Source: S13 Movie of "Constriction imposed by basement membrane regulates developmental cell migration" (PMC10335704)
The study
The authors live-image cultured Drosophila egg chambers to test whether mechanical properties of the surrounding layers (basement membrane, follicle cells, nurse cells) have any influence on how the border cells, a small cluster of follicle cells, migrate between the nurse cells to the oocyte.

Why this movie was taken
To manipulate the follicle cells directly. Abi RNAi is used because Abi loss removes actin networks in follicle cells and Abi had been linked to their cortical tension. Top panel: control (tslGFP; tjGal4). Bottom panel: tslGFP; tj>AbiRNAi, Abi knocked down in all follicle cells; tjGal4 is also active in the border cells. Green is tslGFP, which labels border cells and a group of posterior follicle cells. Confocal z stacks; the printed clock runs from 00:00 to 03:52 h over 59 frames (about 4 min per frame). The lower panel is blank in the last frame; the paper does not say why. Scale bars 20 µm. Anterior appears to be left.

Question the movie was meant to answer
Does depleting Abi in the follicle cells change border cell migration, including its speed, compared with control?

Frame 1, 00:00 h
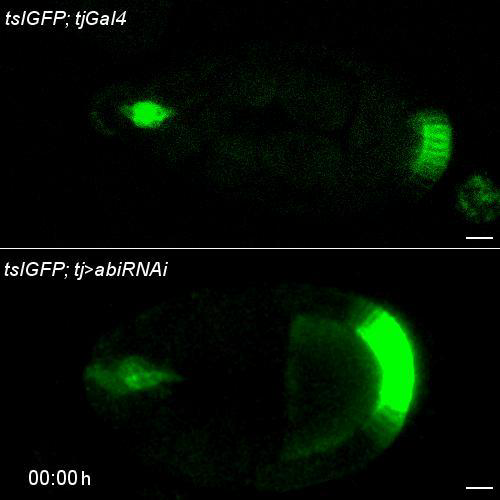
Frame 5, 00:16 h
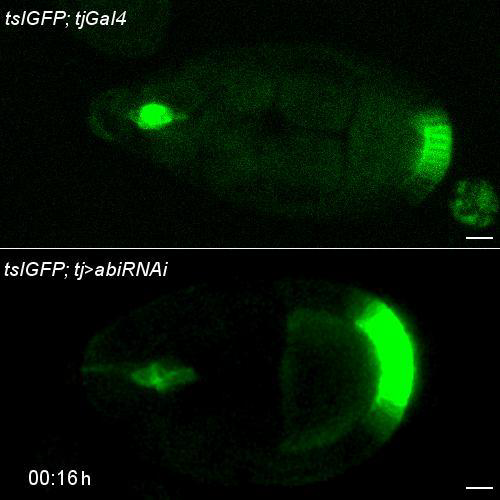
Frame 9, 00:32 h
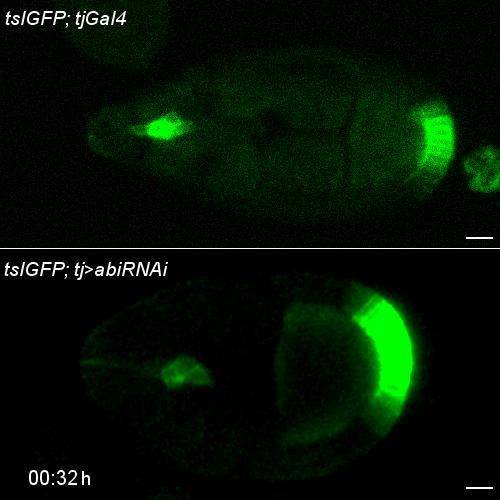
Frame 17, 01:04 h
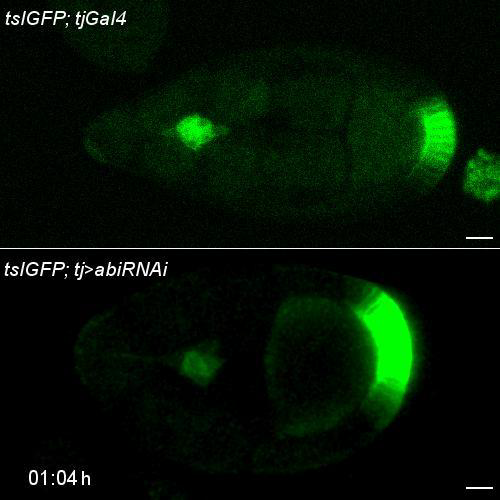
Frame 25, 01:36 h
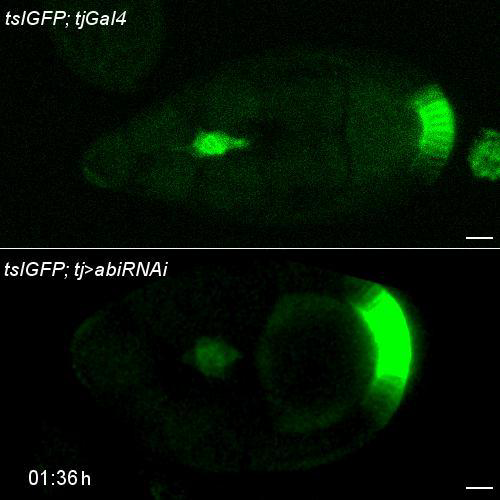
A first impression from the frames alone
The oocyte in the Abi RNAi chamber rounds up, so its anterior advance may be shape change more than growth. At 00:00 the oocyte has a nearly flat anterior face and broad lateral corners. By 01:52 it is close to round and bulges anteriorly. Read roughly off the contact sheets against the scale bar, its long axis grows from about 70 to 90 µm while its width falls by about 10 µm. An oocyte that only grew should not narrow. Crude length times width squared stays about constant, although the shape is not a true ellipsoid. Inference: oocyte cortical tension may rise relative to the nurse cells, or the Abi-depleted lateral follicle cells may hold or compress the oocyte differently. Either would shorten the border cells' path without changing their motility. The notes recorded the advance but not the narrowing.

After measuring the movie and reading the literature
Fly egg cell's front bulges as it grows
In one Abi-depleted egg chamber the front face of the egg cell changes from nearly flat to domed over two hours while the cell appears to grow and narrows only slightly, and because one of two control chambers domes as well, the bulge cannot be put down to Abi loss.

The tests that would settle this finding could not be run: the movies show one plane, give no oocyte volume or tension, and the paired control does not look stage-matched. What follows rests on one Abi-depleted chamber and three comparison panels.

As the border cells cross the nurse cells in that chamber, the oocyte's anterior face changes from nearly flat to domed. The middle of the face lies 2.7 µm ahead of its edges at frame 3 and 10.4 µm ahead at frame 27. The oocyte lengthens by about 20 µm, and its width falls by 3-4 µm at most, not 10 µm.

The first reader suspected shape change rather than growth. Simple volume proxies rise 25-27%, but they count the dome tip as length or ignore a 3-5 px drift of the cap. Using the mean position of the face and the measured narrowing, the rise is only about 11-15%. Growth may therefore explain a third to two thirds of the axial advance. Doming is a real contributor; which is larger is unresolved. Constant volume is not supported.

The cause is untested, and the counts do not point to Abi. Doming increases in 1 of 2 Abi panels and 1 of 2 controls. Against a purely ordinary reading, the S13 control stays nearly flat for 3.6 h, and the S14 Abi oocyte is already convex at its start. In S13 about 65% of the doming is present by frame 15, before the border cells arrive, so pulling by them is unlikely. A plane change remains possible, particularly for the narrowing. Stage-related oocyte expansion varying between chambers is the best reading, at about 60%.

The source paper shows this chamber in S9 Fig B-B', where the rounding is visible, but plots only border cell speed. Speed came from cluster-centre displacement, so a nearer oocyte does not by itself inflate it. The tip-to-face distance does shorten by about 14 µm.

The nearest paper opened links follicle cell affinity to oocyte shape and growth (PMC9605976). A convex oocyte is known after nurse cell E-cadherin loss (PMC10112906). Wild-type S9 oocytes are described as concave (PMC7703951), which makes convex faces here mildly unexpected, including in a control. What is left as new is a small descriptive case: live doming in two chambers. Oocyte volume and face curvature in stage-matched 3D stacks from the authors' six Abi and eight control chambers would decide whether Abi loss promotes it.

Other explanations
1) Abi-depleted follicle cells change the forces on the oocyte (about 15%). For: the S13 Abi chamber domes and its paired control does not; mirr>AbiRNAi lowers follicle and nurse cell tension (Fig 6C,F); the S14 Abi oocyte is convex from the start. Against: no further doming in S14 Abi, doming in the S14 control, and an S13 pair that by eye is not stage-matched.

2) Plane, roll or tilt change (about 17%). For: the chamber moves about 20 px in the panel, GFP dims, and one plane is shown; 1-4 µm of narrowing is within its reach. Against: chamber width stays within about 1.5 µm, the cap moves 3-5 px, and doming is smooth.

3) Border cells pull the oocyte forward (about 4%). For: the bulge is on their axis and near the leading protrusion at frame 29. Against: about 65% of the rise is present by frame 15 (2.7 to 7.7 of 10.4 µm), when the cluster front is still more than 30 µm from the face.

4) Rounding at constant volume from a rise in oocyte cortical tension, the first reader's idea (about 4%). For: the most conservative growth proxy is only 11-15% and the fixed-window volume levels off at the end. Against: all proxies rise. Tension was not measured.

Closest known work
Nearest: PMC9605976 (opened, passages). Eya-controlled follicle cell affinity sets the nurse cell-oocyte interface angle and oocyte growth by stage; in its model the angle rises above 90 degrees and growth stops once the oocyte covers Eya-negative cells. Same: oocyte shape and growth tied to the follicle layer. Differs: no Abi, no border cell path.

PMC7703951 (opened, passages): oocyte anterior membranes are convex up to S7 and concave from S8. Same: face curvature as a mechanical readout. Differs: opposite sign at S9.

PMC10112906 (opened, passages): after nurse-cell E-cadherin knockdown the oocyte curves out into the nurse cells (11 of 18). Same: convex oocyte. Differs: germline adhesion, later stage.

Left as new: live doming in one tj>AbiRNAi chamber and one mirrGal4 control during border cell migration. No paper seen in the searches reports this for follicle cell Abi loss; search hits other than these three and the source were not opened.

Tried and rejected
Dome fits in S1 were dropped because the detector jumps onto border cells and patchy oocyte GFP. Threshold outlines leaked or broke. My earlier claim that growth supplies more than half of the advance is withdrawn: it ignored drift of the cap and the narrowing. Side note only, in the pair shown, without drift correction and over different parts of the path: cluster speed is about 0.59 µm/min for Abi (130.5 to 219.8 px in 112 min) and about 0.55 µm/min for control (146.6 to 317.9 px in 232 min), so this pair alone shows little of the reported difference.

